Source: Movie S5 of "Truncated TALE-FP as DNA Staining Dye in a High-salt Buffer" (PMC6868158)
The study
The authors make a fluorescent DNA stain, tTALE-FP, by fusing a truncated TALE DNA-binding protein to a fluorescent protein. They test how it binds single large DNA molecules in vitro and compare it with other stains, including the intercalating dye YOYO-1.

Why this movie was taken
It is part of a test of whether stained DNA can be used to follow an enzyme reaction live. No cells are filmed. Bacteriophage λ DNA molecules (48.5 kb, about 16.3 µm at full contour length) are each tethered by one end, through biotin and NeutrAvidin, to a PEG-coated coverslip in a flow cell and stretched by buffer flow. They are stained with tTALE-FP (2 nM in the matching figure), so bright signal on black marks stained DNA. The restriction enzyme EcoRI, which has five recognition sites in λ DNA, is supplied. Single-panel fluorescence microscopy; no clock or scale bar is visible in the frames supplied, and the frame interval is not stated.

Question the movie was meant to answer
What happens over time to individual tTALE-FP-stained, tethered DNA molecules in the presence of EcoRI?

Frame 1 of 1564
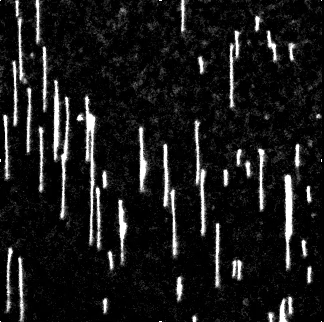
Each bright line is a λ DNA molecule held by one end through biotin–NeutrAvidin and pulled straight by flow, which works against the coiling tendency of a free polymer. tTALE-FP coats it: the truncated TALE probably binds backbone and groove without intercalating, so the helix should stay close to its native form. EcoRI, a dimer that recognises GAATTC and needs Mg²⁺, must find its five sites on this coated DNA and cut both strands. Because only one end is anchored, a cut should release everything downstream into the flow and leave a shorter tethered stub. The experiment asks whether the enzyme can still work through the stain.

At the start, many molecules are intact or nearly so: they share a similar extended length and lie parallel, and the stain runs continuously along each. Thicker stretches are probably neighbouring molecules lying side by side. A second population, mostly on one side of the field, is already only about a quarter to two-fifths as long. These may have been cut before recording began, or broken by shear during handling; one frame cannot tell. Short chains also stretch less in flow, so length alone does not identify the site. Watching full-length molecules shorten will be the real test.

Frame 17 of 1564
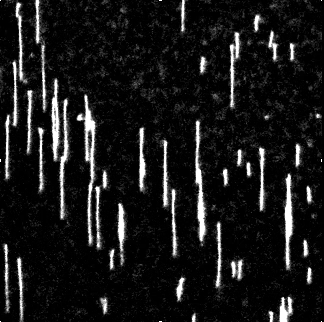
The tethered DNA is mainly fluctuating under flow, and I see no clear cut: the full-length molecules keep their length and the short stubs keep theirs. One end of each molecule stays nearly fixed while the other swings sideways, as expected for a polymer held at a single biotin anchor. This swinging also opens gaps between overlapping molecules, which supports reading the thick stretches as neighbours. One apparently double-length line now shows as two molecules end to end.

A stained piece about two-thirds of full length appears in an empty area, holds its place briefly, then is gone. The tethered molecule just downstream is now thicker and brighter along a comparable length, so the piece has probably been carried onto it. It may be a fragment cut upstream, or loose DNA that stuck for a moment; its source was not seen. EcoRI may still be searching, or waiting on the conditions it needs to cut.

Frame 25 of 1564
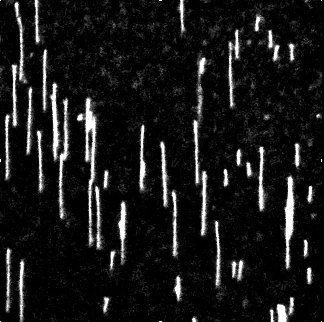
Loose DNA is washing past the tethered molecules, while the tethered molecules themselves show no cut. The extra stained piece on the lower of the two end-to-end molecules shifts onto its downstream neighbour, then leaves it. The first molecule thins to normal within a frame and the second later, and both keep their full length, so the thickening was a passenger rather than part of either tether. This supports the earlier reading of a carried piece. Its travel runs from anchored ends toward swinging free ends, the direction flow should push it.

By the end, a dim, blurred strand roughly two-thirds of full length lies further downstream, reaching a short stub. It is probably the same piece, briefly snagged and fluctuating or riding above the focal plane, though another fragment could have arrived unseen. Its source remains unknown, so it is not evidence of EcoRI cutting here. The full-length molecules' free ends only wander slightly, so EcoRI has not yet visibly shortened them.

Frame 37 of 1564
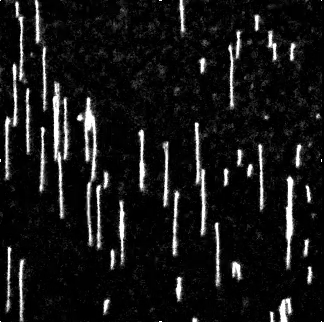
EcoRI has still not produced a cut I can identify. The loose strand snagged at the short stub is carried on past it, lies briefly near the downstream border, and is gone within about six frames, while the stub stays put. That fits unattached DNA drifting with the flow.

One apparent break, among the molecules on the side with the stubs, is not cleavage. A long line separates into a full-length molecule and a short piece beyond its free end, but the short piece stays, whereas a released fragment should wash away. It is probably a separately anchored stub that the longer molecule's tip had been touching.

A more ambiguous case is a central molecule whose free end draws back by about 8% and remains there, with a hooked, bright tip. Loss of λ's smallest terminal EcoRI fragment (3.5 kb, about 7%) would look similar if that end is free, but no fragment is seen leaving. The tip has more likely folded back as tension there is lowest; a neighbour's tip also curls without shortening. Re-extension would settle it.

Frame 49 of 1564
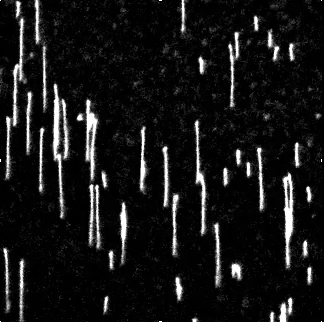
EcoRI has still not visibly cut a tethered molecule, and the ambiguous case from the last note is now settled: the central molecule that had drawn back with a hooked tip is straight again, back to full length by the next sampled frame and still so at the end. DNA lost to cleavage could not return, so its tip had only folded back.

Its neighbour, whose tip had curled, now measures about 7% shorter, with the anchored end unmoved. No fragment is seen leaving, so this is probably the same tip motion. Tension in a tethered chain falls toward the free end, where thermal motion most easily crumples it. Loss of λ's 3.5 kb end fragment would therefore be hidden in this noise unless the shortening persisted.

In the thick line among the stubs, two free tips now separate while their lower parts stay merged, confirming closely anchored neighbours. EcoRI may still be arriving, searching or slowed by the stain; these frames cannot tell.

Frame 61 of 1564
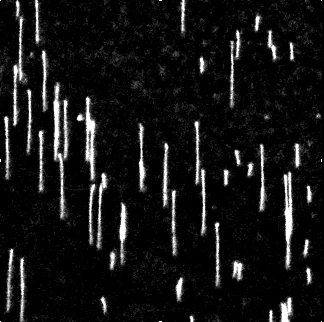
EcoRI has still not visibly cut a tethered molecule: no fragment leaves, and no line becomes a persistently new stub. The central neighbour that was about 7% shorter has re-extended, so its shortening was tip motion, as suspected. Another full-length molecule, among the isolated ones near the row of stubs, curls its tip into a hook and is straight again by the next sampled frame, showing how readily the low-tension free end collapses and recovers.

One new case stays open. Among the crowded molecules on the side away from most stubs, one has drawn back by about 8% with its anchor unmoved, and holds there through the last two sampled frames. Its tip half looks slightly brighter, which favours folding over loss of the 3.5 kb end fragment.

One bright arch among the stubs now resolves into two short parallel molecules, so it was two closely anchored stubs whose tips had touched. The bound stain persists without obvious dimming, so the lengths remain readable while EcoRI may still be searching.

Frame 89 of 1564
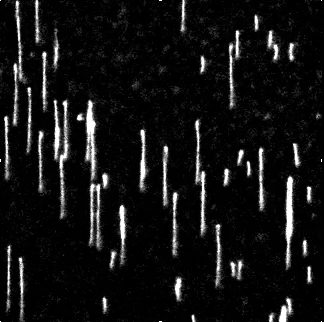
One tethered molecule has probably been severed, the first convincing cut so far. Among the crowded molecules on the side away from most stubs, a thick line had one tip reaching well past its neighbour's. It stays that way through most of the interval, then within a few frames the extra tip is gone and the upper part thins to a single strand. A dim, slightly blurred piece, roughly 60% of full length, now lies just beyond, in line on the free-end side where flow would carry a fragment.

The whole line was longer than one full molecule, so the severed molecule must have been anchored partway along its neighbour, not at the same place. A thick segment of about 30% of full length remains exactly there, beside the intact neighbour, as a tethered stub should. The break therefore lay about a third of the way from the anchor, though overlap prevents naming the site. EcoRI cleavage is the leading explanation; shear, light-induced breakage or a departing passenger are possible.

Elsewhere, full-length molecules only fluctuate at their tips, and the paired tips among the stubs have merged again without losing DNA.

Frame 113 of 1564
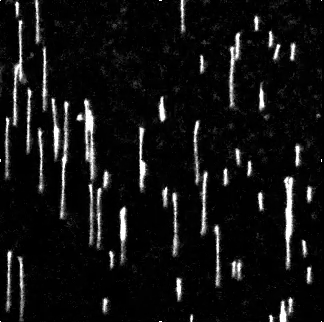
EcoRI now appears to be cutting: two isolated full-length molecules, one in the centre and one among the stubs, are severed within a few frames of each other. In the latter, a gap opens about a third of the way from the anchor, and the far piece then travels downstream as one unit. The central molecule breaks slightly later. Both anchored ends stay put, leaving stubs about 30% of full length. The released pieces shorten to well under the length they lost, as expected when DNA drifts with the flow and recoils into a coil.

Both breaks leave stubs like the one from the earlier suspected cut, and matching most of those present at the start, so site-specific cleavage is more likely than random shear or light damage, and those early stubs were probably cut before recording. Since stubs stretch less, the site remains unnamed. tTALE-FP evidently does not block breakage and stays on both products.

The piece from the earlier suspected cut also washes downstream and out of view, while the thick stub-length segment it left stays, which strengthens that reading.

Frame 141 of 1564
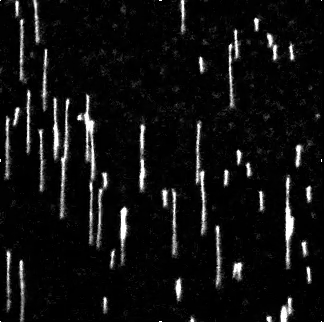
EcoRI is probably still cutting: at least one more tethered molecule is severed, and likely a second. Among the crowded molecules, a full-length one is abruptly reduced to a stub about 30% as long, its anchored end unmoved, and a dim piece is briefly seen downstream beside its neighbour. Slightly later, the thick cluster near the short stubs loses one of its paired free tips. A faint strand appears just beyond, then disappears. A bright shoulder of about stub length remains near the anchors of a surviving neighbour, as a cut third molecule would leave.

The fragments from the two earlier breaks meanwhile drift downstream and out of view; one brushes past an anchored stub without displacing it.

Staggered timing fits independent enzyme encounters, while the recurring stub length favours a preferred position over random breakage. If these molecules are held by λ's left end, the nearest EcoRI site, at 21.2 kb (44%), could give such stubs, since shorter chains stretch less. That orientation is my guess. Most other long molecules remain uncut.

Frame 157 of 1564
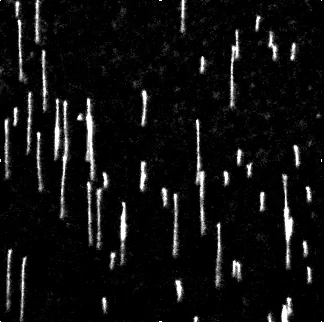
EcoRI has probably cut another tethered molecule, and this time the released piece did not wash away. A long molecule in open space beside the crowded group, still continuous early on, separates within a few frames. Its anchored end stays put beneath a bright remnant about 45% of full length. The freed part first appears compact downstream, then lengthens to slightly over half of full length while its upstream end holds still. Free DNA in flow recoils and drifts, so this piece has probably snagged on the surface, where flow can stretch it again.

The two lengths nearly add up to the whole, as expected for a cut near the middle of λ. But the remnant is kinked and was already thickened before the break, so it may be two overlapping stubs, and the site stays unnamed. A snagged fragment also warns that some early stubs may be captured products rather than biotin-held ones.

I see no other clear cut; other long molecules only swing or shift at their tips.

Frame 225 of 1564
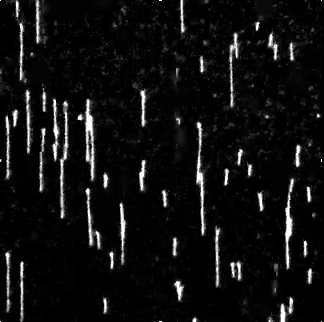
EcoRI is probably still cutting: three more tethered molecules shorten permanently, at separate times. One in the crowded group is cut early. Late on, an isolated molecule near the centre shows a gap about a third of the way from its anchor before its far piece disappears, and a third, at the edge of the crowd, follows soon after. All three anchors hold, leaving stubs of roughly 30% of full length. This repeated outcome strengthens the case for a preferred cut position over random breakage. Another crowded molecule is newly kinked and faintly interrupted, but has not lost DNA.

Existing products now begin to shorten too. Late in the interval, one of the original stubs nearest the downstream border drops to about half its length, its anchor unmoved, and stays short, probably a repeat cut.

The bright remnant below the snagged fragment now resolves into two offset short pieces, so its 45% length probably does not measure one product, and the lower stub may match the others. The snagged piece stays put.

Dim, blurred strands pass repeatedly, some appearing upstream of any visible break, so loose DNA is probably also arriving from outside the field. Many long molecules remain intact, and surviving stubs stay stained.

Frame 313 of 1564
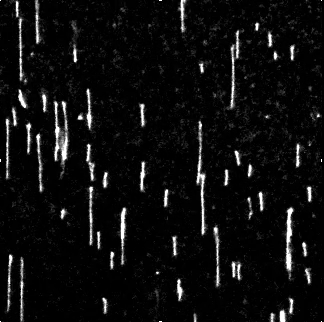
EcoRI is probably cutting at much the same pace: five more long molecules go in this interval, similar to before once its length is allowed for. Two adjacent long molecules in the crowd are severed early, leaving stubs under a third of full length above unmoved anchors; a piece of about 60% stays just downstream, probably snagged. Midway, the thick line among the stubs abruptly loses its downstream tip, as expected if one overlapping molecule was cut. Two more crowded molecules go late. One keeps about half, suggesting a different site. The other keeps only a compact remnant while a blurred strand crosses its downstream neighbours, so its stub may be freshly recoiled.

Products also shrink further. The earlier snagged fragment loses about 40% of its length with its upstream end fixed, and two more short stubs become shorter still. Repeat cutting is likely, since several of λ's sites cluster in one half. This weakens my guess that all tethers are left-end anchored: a 21.2 kb left-end stub has no further EcoRI site. Partial detachment or folding could also shorten them. Several long molecules still await cleavage.

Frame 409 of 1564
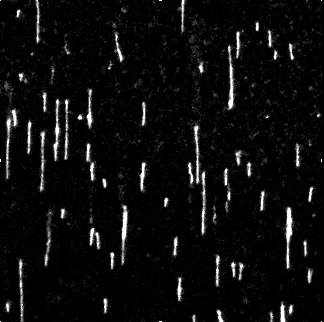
EcoRI is probably making both first and repeat cuts now. Three more long molecules are severed in turn, their anchors unmoved. An isolated molecule on the crowded side is cut to about 30% and one near the centre to about 53%. Shortly after, the long molecule at the crowd's downstream edge loses most of its length, and its stub then shrinks to about 15%. Near the end, one of the paired molecules at the far anchor side also collapses to a compact remnant, too recently to call its final length.

At least three older stubs halve, at different times, and stay short, which tip folding rarely does. The spread of lengths, about 53, 30 and 15%, resembles successive cuts in λ held by its right end, where most sites cluster. That is a guess, and further weakens left-end tethering for these molecules; stubs that stay near 30% could be oppositely held.

Blurred loose strands keep passing. About twelve long molecules remain, so cutting is still staggered.

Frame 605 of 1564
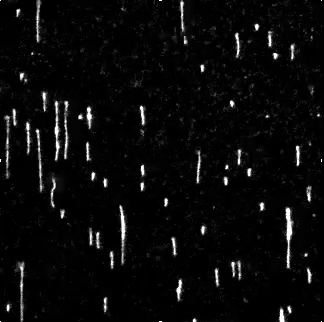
EcoRI is probably still cutting, but repeat cuts of existing stubs now outnumber first cuts. Early on, two long molecules, one at the centre and one isolated near the stubs, fall within one sampled step to about 15% of their length. The second later shrinks to a compact spot. The other long central molecule is cut midway and keeps about 55%. All three anchors hold, and no released piece can be traced to its source.

At least five older stubs also shorten for good, at different times: pieces of about 60% and 50% drop to about 30%, and others near 30% become spots. Such stepwise trimming fits λ held by its right end, where the expected remnants are 56, 46, 35, 19 and 7%, though short chains stretch less. Many stubs near 30% stay unchanged and could be left-end-held. Both orientations remain a guess.

About nine long lines persist. First cuts seem slower, perhaps because fewer intact molecules remain. Loose strands still pass and disappear, while anchored products remain stained.

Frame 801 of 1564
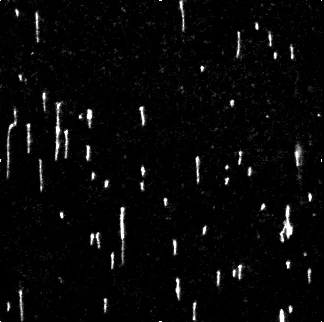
EcoRI is probably still cutting, and first cuts have picked up: five of the nine remaining long molecules are severed, so the slowdown I suggested last time was probably chance in small numbers. Two go earlier, the edge molecule on the crowded side and the long one among the stubs. Three on the crowded side follow later, within one sampled step. Anchors hold. The three later molecules keep about 50% of full length, while the one among the stubs keeps only a compact remnant beside an overlapping, still-stained piece.

Half-length products fit one of λ's central sites, at 21.2 or 26.1 kb, but reduced stretching prevents choosing. If these tethers are right-end-held, they retain further sites and should shrink again. At least two older stubs halve and stay short; another near the centre shortens too recently to judge.

Loose DNA still arrives. One piece lies briefly across the new remnant, then leaves, and the previously snagged wavy strand is gone. Another, about 30% of full length, appears abruptly near the upstream border and stays. It is probably a captured fragment, so not every short, fixed piece is a product cut where it sits. About four long lines remain uncut.

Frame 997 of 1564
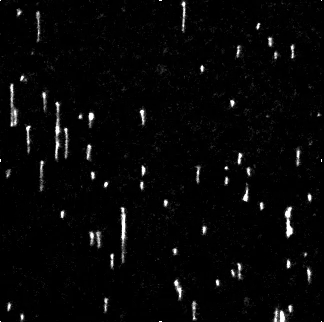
EcoRI is probably still cutting, with one first cut and at least five repeat cuts. The hooked long molecule at the crowd's outer edge is severed near its anchor late on. A compact stub of about 15% stays there, but the freed part remains near the former tip, first collapsed, then stretched downstream from that point to about 75% of full length. The hook suggests its tip was already stuck to the surface, so flow swung the cut end over. The two lengths roughly fit a cut 19% from λ's right end.

At different times, two isolated half-length products drop to about 32% and 22%, a third falls to a spot, and two stubs near 28% become spots, all above unmoved anchors. Yet the three half-length products formed last interval have not shortened. They may be left-end-held with no site remaining, or simply not yet recut.

Loose DNA still arrives and leaves. Only two or three long lines remain, some possibly overlapping pieces.

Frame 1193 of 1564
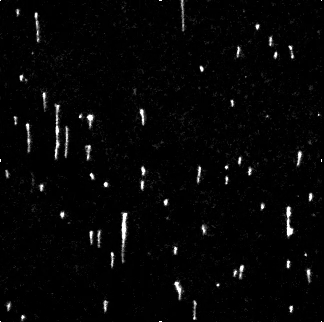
EcoRI is probably still working, but mainly by trimming earlier products; I see no convincing first cut. Early on, a half-length molecule in the crowd drops within one sampled step to about 15%, its anchored end unmoved, and stays compact. Its remaining tether therefore probably still held an EcoRI site, as expected for a right-end-held λ. Its similar neighbours keep their length, fitting opposite tethering or simply waiting. Two stubs near the centre and far side also become spots, one midway and one late on, perhaps further cuts.

The large fragment snagged at the crowd's outer edge disappears within a few frames. Cleavage or release from the surface could explain this. The tethered stub that had lain beside it is left behind, and itself halves soon afterwards. A short piece seen among the stubs at the start is gone within three frames, so it was passing DNA rather than a tethered product. The thick bundle at the upstream border vanishes all at once midway, which fits detachment better than independent cuts, although its anchors are out of view.

Two long lines remain. One draws back about 10% with a bright blunt tip, probably folded rather than cut. Loose DNA still passes.

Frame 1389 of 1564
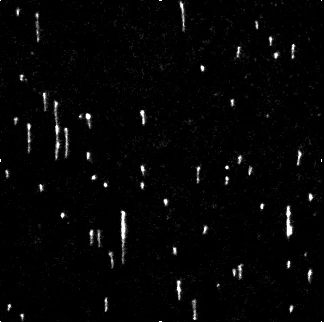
EcoRI has probably slowed to occasional recutting: I see one clear shortening and no first cut. A crowded-side stub of about 27% of full length keeps its length through the early part of the interval, then abruptly drops to about 15% with its anchored end unmoved. It stays short, so a cut that removed its free-end half fits better than tip folding.

A nearly full-length, blurred strand briefly covers a central stub and is gone by the next sampled frame, leaving the stub unchanged; loose DNA is still passing. Both long lines extend again by about 5%, which confirms that the earlier draw-back was folding.

Several half-length products persist unchanged. At about 47–50% they are slightly longer than a finished left-end product should be (44% at most, and less once reduced stretching is counted), which corrects my suggestion that no site may remain. They probably retain a site but await cutting, perhaps because EcoRI is losing activity or the stain locally hinders it. Stubs remain stained, though clearly dimmer than at the start, so their survival can still be followed.

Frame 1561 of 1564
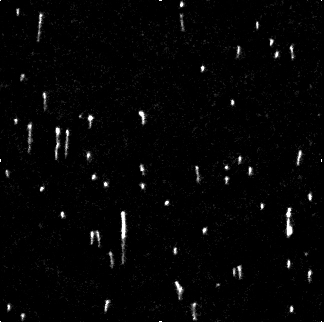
EcoRI is probably still recutting slowly as recording ends. Partway through, a half-length molecule at the downstream border drops from about 50% to 30% of full length, its anchored end unmoved, and stays short. This supports my correction that half-length products still hold a site. A compact spot is left at its old tip. That end was already extra bright well before the break, so the spot is more likely a separate piece the tip had covered than a newly snagged fragment. At about the same time, a short stub beside the crowd shrinks to a spot.

Late on, one of the two remaining long lines abruptly loses its free-end part, keeping about half of full length above an unmoved anchor. A bright bead already lay at the break, so a separate overlapping piece may have left instead. But the lost part and the gaps between beads are equally bright, as one continuous strand should be, and the remnant matches the half-length product beside it. A first cut near λ's centre is therefore more likely.

The last long line keeps its length, yet its sharply brighter free-end half suggests overlapping molecules, so it may not be intact λ. The other half-length products also persist. The remnants remain readable with stain attached, so tTALE-FP allowed the probable digestion to be followed, though without an enzyme-free control here, breakage by light or shear cannot be excluded.

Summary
Each λ DNA molecule is tethered by one end and extended by flow, so a double-strand cut frees the downstream part and leaves an anchored stub. EcoRI must find its sites on DNA coated with tTALE-FP. The movie has no clock, so times are frame numbers.

Through about frame 85, tethered molecules only fluctuated, and tips that folded later re-extended. The first convincing break came at about frame 88, and two isolated molecules were severed between frames 103 and 109. First breaks then continued, staggered in time: of about 29 long lines, about 23 were left at frame 157, 15 at 313, 8 at 605 and 2–3 at 997. This fits a roughly constant chance per molecule, with half of the intact molecules lost about every 270 frames. From about frame 208, existing stubs also shortened stepwise, often to about 30%, then 15%, of full length. After about frame 1140, shortening became rare. By frame 1561, mostly stubs and compact spots remained, with a few half-length products and one long line that may be overlapping molecules. Anchored ends usually held. Remnants stayed stained, although the signal per length fell to roughly half. EcoRI cleavage best explains the breaks.

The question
With EcoRI present, most long stained molecules are severed abruptly, one by one, and many remnants are shortened again. The movie answers partly. The fate of individual molecules is clear: frames 1 and 61 show them long, frame 157 shows the first new stubs beside those present from the start, and frames 801 and 1561 show mostly short remnants. Frames 89–113 show gaps opening and freed pieces moving downstream, so loss of stain alone cannot explain these breaks. The stain therefore permits live following of cutting. Without an enzyme-free control, breakage by light or shear is not excluded, but two things argue against it: remnant lengths fall into a few classes, and DNA-binding fluorescent proteins are reported not to cause photo-induced breaks [PMC9412447]. Some loose DNA sticks and stays, so not every short piece is a local product. Reduced stretching of short chains and unknown tether orientation prevent firm assignment of sites, and no unstained comparison shows whether tTALE-FP slows EcoRI.

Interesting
1. No clear cut occurs in the first 85 frames, although about six would be expected at the later rate. Yet most of the stubs already present at frame 1 have the same length, about 30%, as many later products. Some site-specific cutting may therefore have happened before recording, followed by a pause, perhaps while flow, enzyme or Mg²⁺ was exchanged. The delay is fairly certain; its cause is not. A flow tracer, recording from before enzyme addition, and varied enzyme and stain concentrations would test it.

2. In about 20 separable molecules, the first cut left about 50%, 30% or 15% of full length, with no clear case in between or longer. One central molecule stepped through about 52, 29, 14 and 6% above a fixed anchor. This resembles right-end-held λ, whose expected remnants are 56, 46, 35, 19 and 7% before allowing for reduced stretching; left-end-held λ should also give first remnants above 60%. The length classes are fairly certain, the orientation likely but not shown. Tethering a known end and calibrating extension with fragments of known size would test it.

3. Several half-length products survive to the end, one of them for more than 1,200 frames, although similar ones were recut within about 165–310 frames. They may carry blocked sites, or EcoRI may be losing activity. Their survival is clear, the reason uncertain. Adding fresh enzyme late, or mapping the stain against site sequences, would separate these.

